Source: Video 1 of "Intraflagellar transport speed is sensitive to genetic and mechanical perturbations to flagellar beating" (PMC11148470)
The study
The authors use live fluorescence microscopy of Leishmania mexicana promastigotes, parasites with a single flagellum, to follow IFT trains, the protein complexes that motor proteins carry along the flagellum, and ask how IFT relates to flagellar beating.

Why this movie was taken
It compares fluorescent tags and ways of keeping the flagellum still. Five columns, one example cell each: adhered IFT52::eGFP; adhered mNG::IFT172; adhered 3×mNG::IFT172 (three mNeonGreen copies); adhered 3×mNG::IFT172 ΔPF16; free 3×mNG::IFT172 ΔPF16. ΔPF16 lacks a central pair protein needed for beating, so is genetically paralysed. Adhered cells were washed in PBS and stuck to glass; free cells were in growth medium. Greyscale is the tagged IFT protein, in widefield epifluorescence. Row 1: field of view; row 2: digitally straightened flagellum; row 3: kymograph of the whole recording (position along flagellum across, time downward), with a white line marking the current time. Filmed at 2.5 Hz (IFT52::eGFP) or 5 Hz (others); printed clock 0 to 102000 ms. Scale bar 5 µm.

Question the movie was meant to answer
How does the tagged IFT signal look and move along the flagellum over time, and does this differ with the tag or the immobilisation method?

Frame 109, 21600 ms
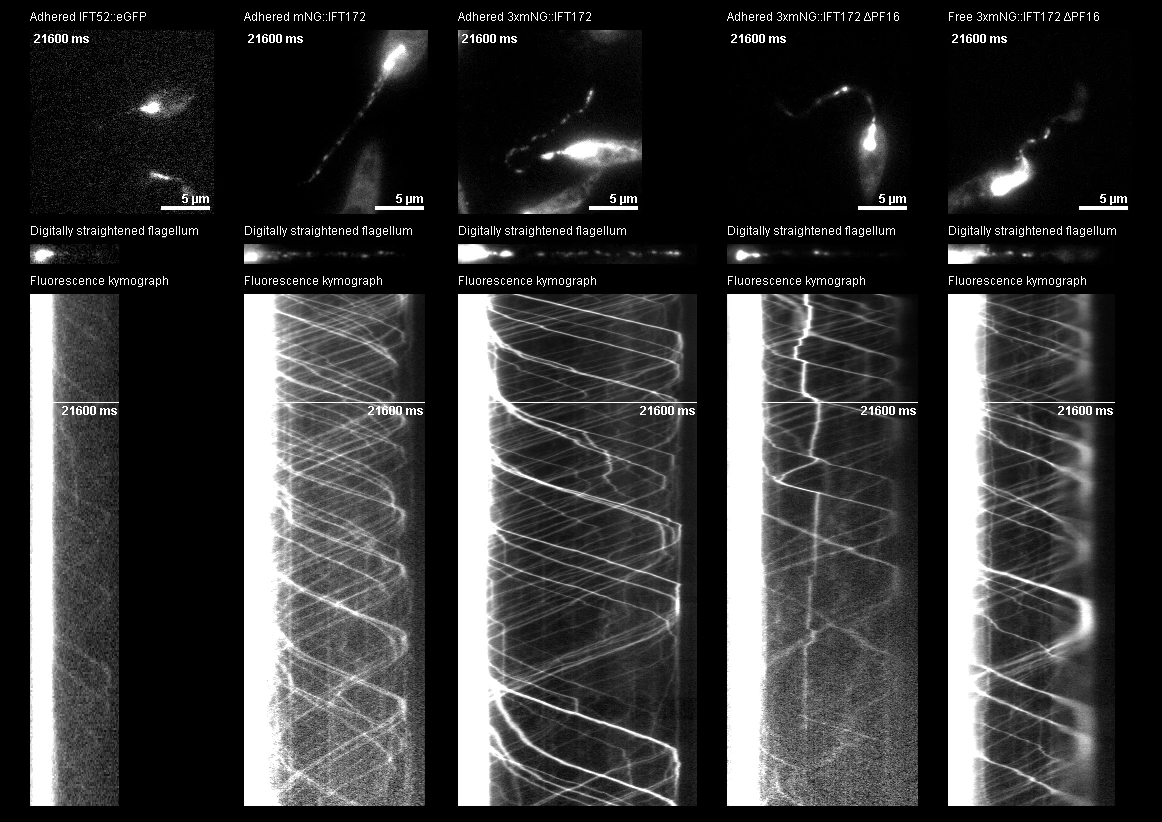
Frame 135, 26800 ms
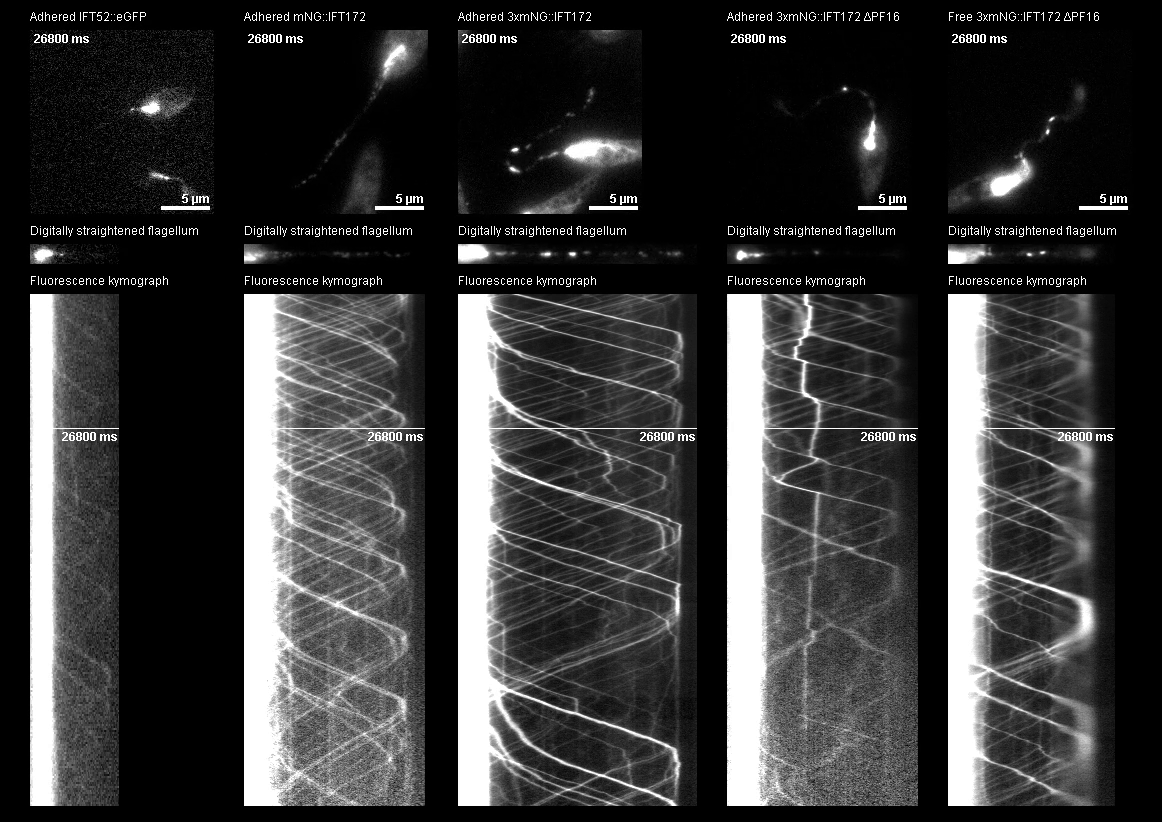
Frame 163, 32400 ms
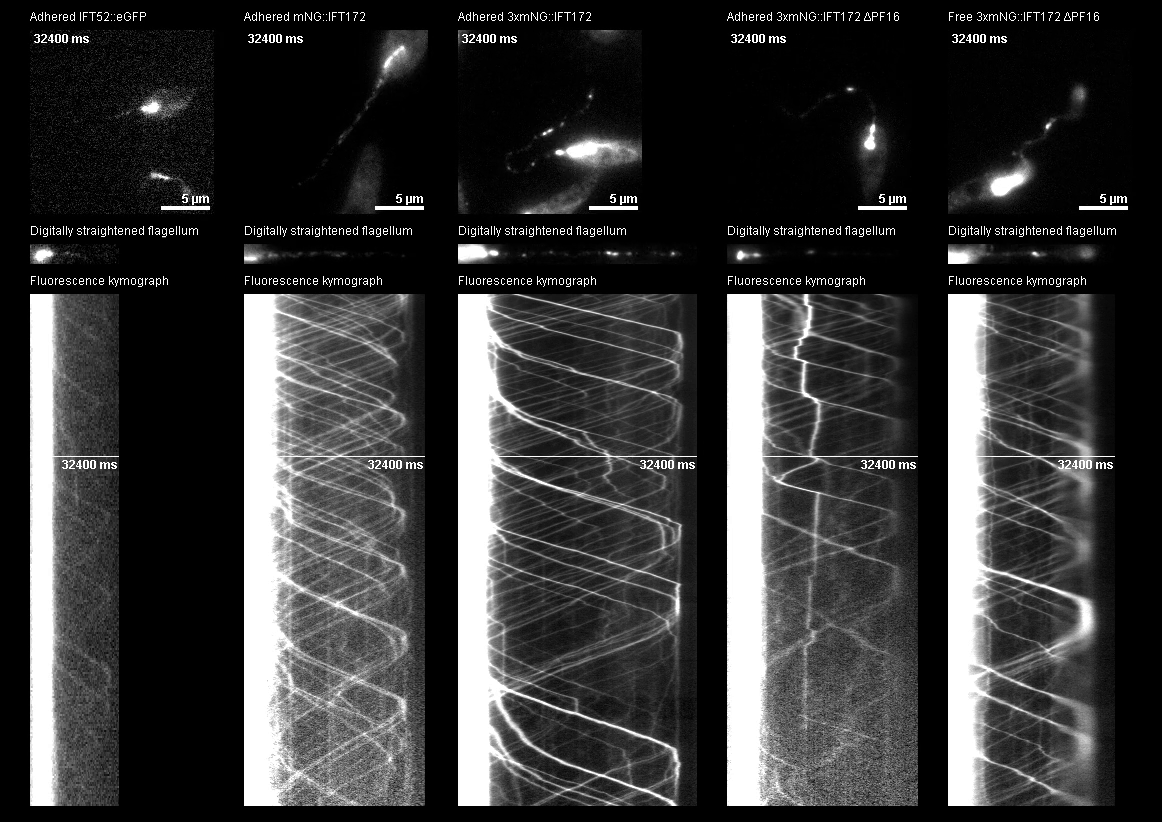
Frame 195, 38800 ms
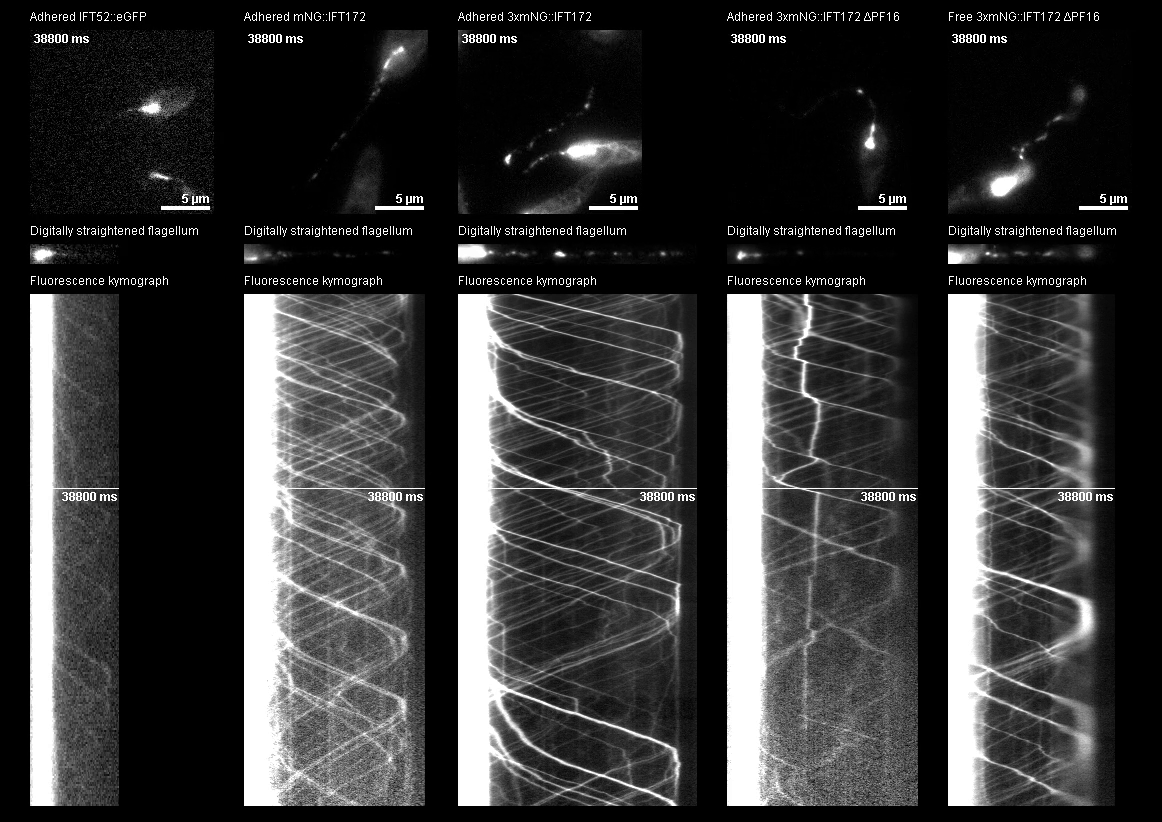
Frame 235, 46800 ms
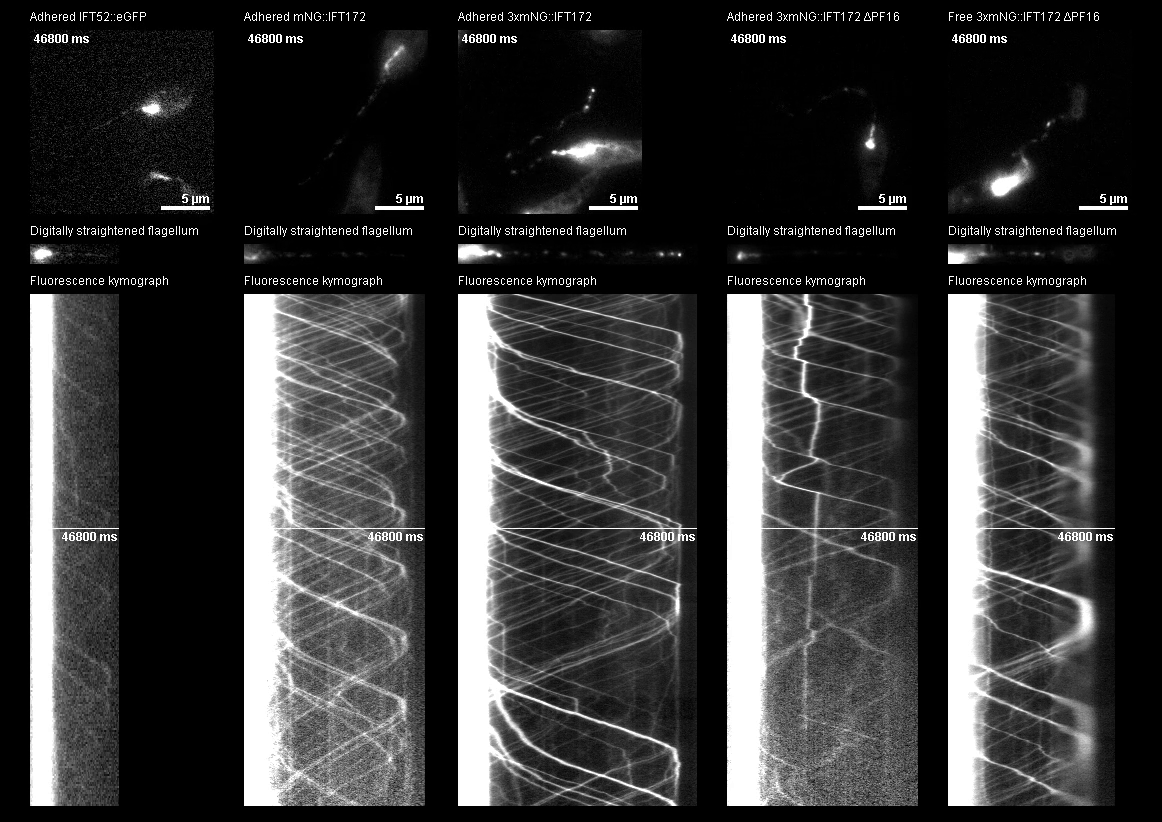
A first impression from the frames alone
A returning train appears to be turned round short of the base, carried out again and left at its former stall site. Seen: after an encounter near 32.5 s the bright punctum runs baseward about 3.8 µm. It meets an outgoing train near 37 s, 1.5-2 µm outside the basal pool, and a single spot heads tipward. Near 39.7 s the spot divides: part runs to the tip and part remains about 5.5 µm out, where the train was last held. Established: the standard view is that trains change direction mainly at the tip and base. Inference: a retrograde train may be captured and reversed in mid-flagellum, and then caught again by the same local defect. Alternatively, the returning train ended unnoticed and the new train was caught independently.

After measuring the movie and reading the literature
Outgoing train carries returning material back out
Once, in one glued-down paralysed Leishmania flagellum, a returning transport train met an outgoing one short of the base; they left outward as one spot of nearly their combined brightness, lost a little to a passing returning train, and then split, leaving part at the old stall site.

Untested first: whether the material left behind is the original train cannot be decided with one colour, physical joining lies below the resolution, and I found no second case. Everything here is one event in one cell.

Intraflagellar transport trains normally turn round at the tip and at the base. In the adhered, paralysed 3×mNG::IFT172 ΔPF16 cell, a bright train sits stalled about 5 µm outside the basal pool while outgoing trains shove it tipward. After one such encounter it starts for home and covers 3.6 µm. At frames 181-186 it faces an outgoing train, both spots resolved in the raw images. Both slow. From frame 187 there is one spot, 1.4 µm from the pool edge, moving tipward. At frame 200 it reaches the former stall site, dark for over 5 s, and divides: one part stays within about 0.1 µm of where the first train departed, the other goes on to the tip.

The first reader's two refuters come out mixed. Brightness: the trains read 995 and 1018, the joined spot 1801-1974, so it starts with nearly the sum; an ordinary encounter in the same cell adds up as well. The share left behind (0.43-0.51) matches the first train's share (0.47-0.49). But the joined spot then drops from 1759 to 1419 at frames 191-193, just as a faint returning train crosses it, and that train reads 99-215 before and 364-532 after. Some material, perhaps a third of the first train, may have been handed on baseward. Continuation: no immediate baseward track is seen, and injected spots show that a full-brightness one would have been, but less than about half could be missed. The spot left behind is also only 0.47 as bright as the first train was there 6 s earlier, bleaching uncorrected.

So the observed V, single spot and re-stall are real. That most of the returning material was carried back out is the best reading; that an intact train was carried and dropped is not shown. Exchange between trains plus a local snag or tether fits almost as well.

The two other movies are too short to test it, and no equally clear case was seen by eye in the other columns. The cell was stuck to glass, which the authors find raises stalling.

The source prints this track in Fig. 1A but outlines only the later stall; I found no mention of the reversal. The nearest opened paper shows single dynein motors reversing mid-cilium in worms; collisions that stop trains and IFT-B reuse in the pool are also in print. Capture of a returning train outside the pool was not found, in a search of titles and abstracts only. I rate it a well-measured anecdote that merits photoactivation.

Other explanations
1. A ended and B alone moved out. Against: joined spot 1.8-1.9 times B at frames 188-189 and no full-brightness baseward track. For: mid-flight excess over B only 1.16-1.4 times, and a fraction of A below about half could go unseen. About 12%.
2. Partial exchange: A, B and then a crossing returning train share material, and a local snag strips part of the mixture. Fits the additive flux, the gain of the faint returning train and the near 50:50 division. About 35%; it overlaps with capture and differs only in what is left behind.
3. A is tethered and the tether, not a snag, halts it. For: shoves ending near frames 112, 165 and 200 stop at x=93-94.7. Against: earlier shoves stop at about 80-82 and A ran 3.6 µm freely. About 15%, compatible with capture.
4. Plain crossing on separate doublets. Against: a baseward spot like A is expected just after frame 188 and is absent. The faint returning train after frame 194 is not A, since it is tracked from x=92 at frame 183. Under 5%.
5. Artefact of saturation, focus or rendering. Against: both spots resolved, unsaturated, no duplicate frames in 150-240. Under 3%.

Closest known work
Nearest: PMC5331336 (C. elegans IFT-dynein, passages opened). Single dynein motors switch direction along the cilium (38 switches, 89% anterograde-to-retrograde; retrograde-to-anterograde 0.07 per µm). Same: mid-cilium retrograde-to-anterograde turns. Differs: single motors, no merger of visible trains and no re-stall; its abstract says cargo direction does not change along the track. Left as new: the apparent capture of most of a returning train, outside the pool, by an outgoing one, and the re-deposit at a former stall site, n=1.
PMC5662288 (Chlamydomonas, passages opened): trains reverse at tip and base; early pausing and reversal of anterograde trains very rare; trains split and mix at the tip; frequent reversal noted for C. elegans and mouse olfactory cilia.
PMC11770126 (VashL mutant, passages opened): crossing of opposite trains causes stoppages, not capture.
PMC3679542 (passages opened): surface beads move between trains and reverse; trains pause at adhesions. Membrane cargo, not trains.
PMC5451262 (passages opened): part of returning IFT-B is reused in outgoing trains at the basal pool; occasional subdistal retrograde starts. Not outside the pool near the base.
PMC11148470 is the source.

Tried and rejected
My earlier limit of 20-25% on an unseen baseward remnant was too tight; the injection test gives about half. Automatic fate count of returning trains over four columns failed its positive control and is not used. Lateral offset of spots to identify doublets: 0.1 µm or less and position-dependent, uninformative. Bleaching correction from the stalled spot: inconsistent rates (A halves over frames 113-158, S flat over 203-217), so only near-in-time ratios are used. Whole-segment budget x=44-98: falls from 3131 (frame 186) to 2398 (199), so it does not prove conservation; trains enter and leave and bleaching is unknown. Shear-averaged continuation search swamped by the joined spot. S flux after about frame 220 contaminated by crossings. One script failed, repeated in a check. A track from frame 421 seeming to start at the stall site was too dim. Ten searches (15-17, 25-28, 32-34) found no report of such capture; they match titles and abstracts only.

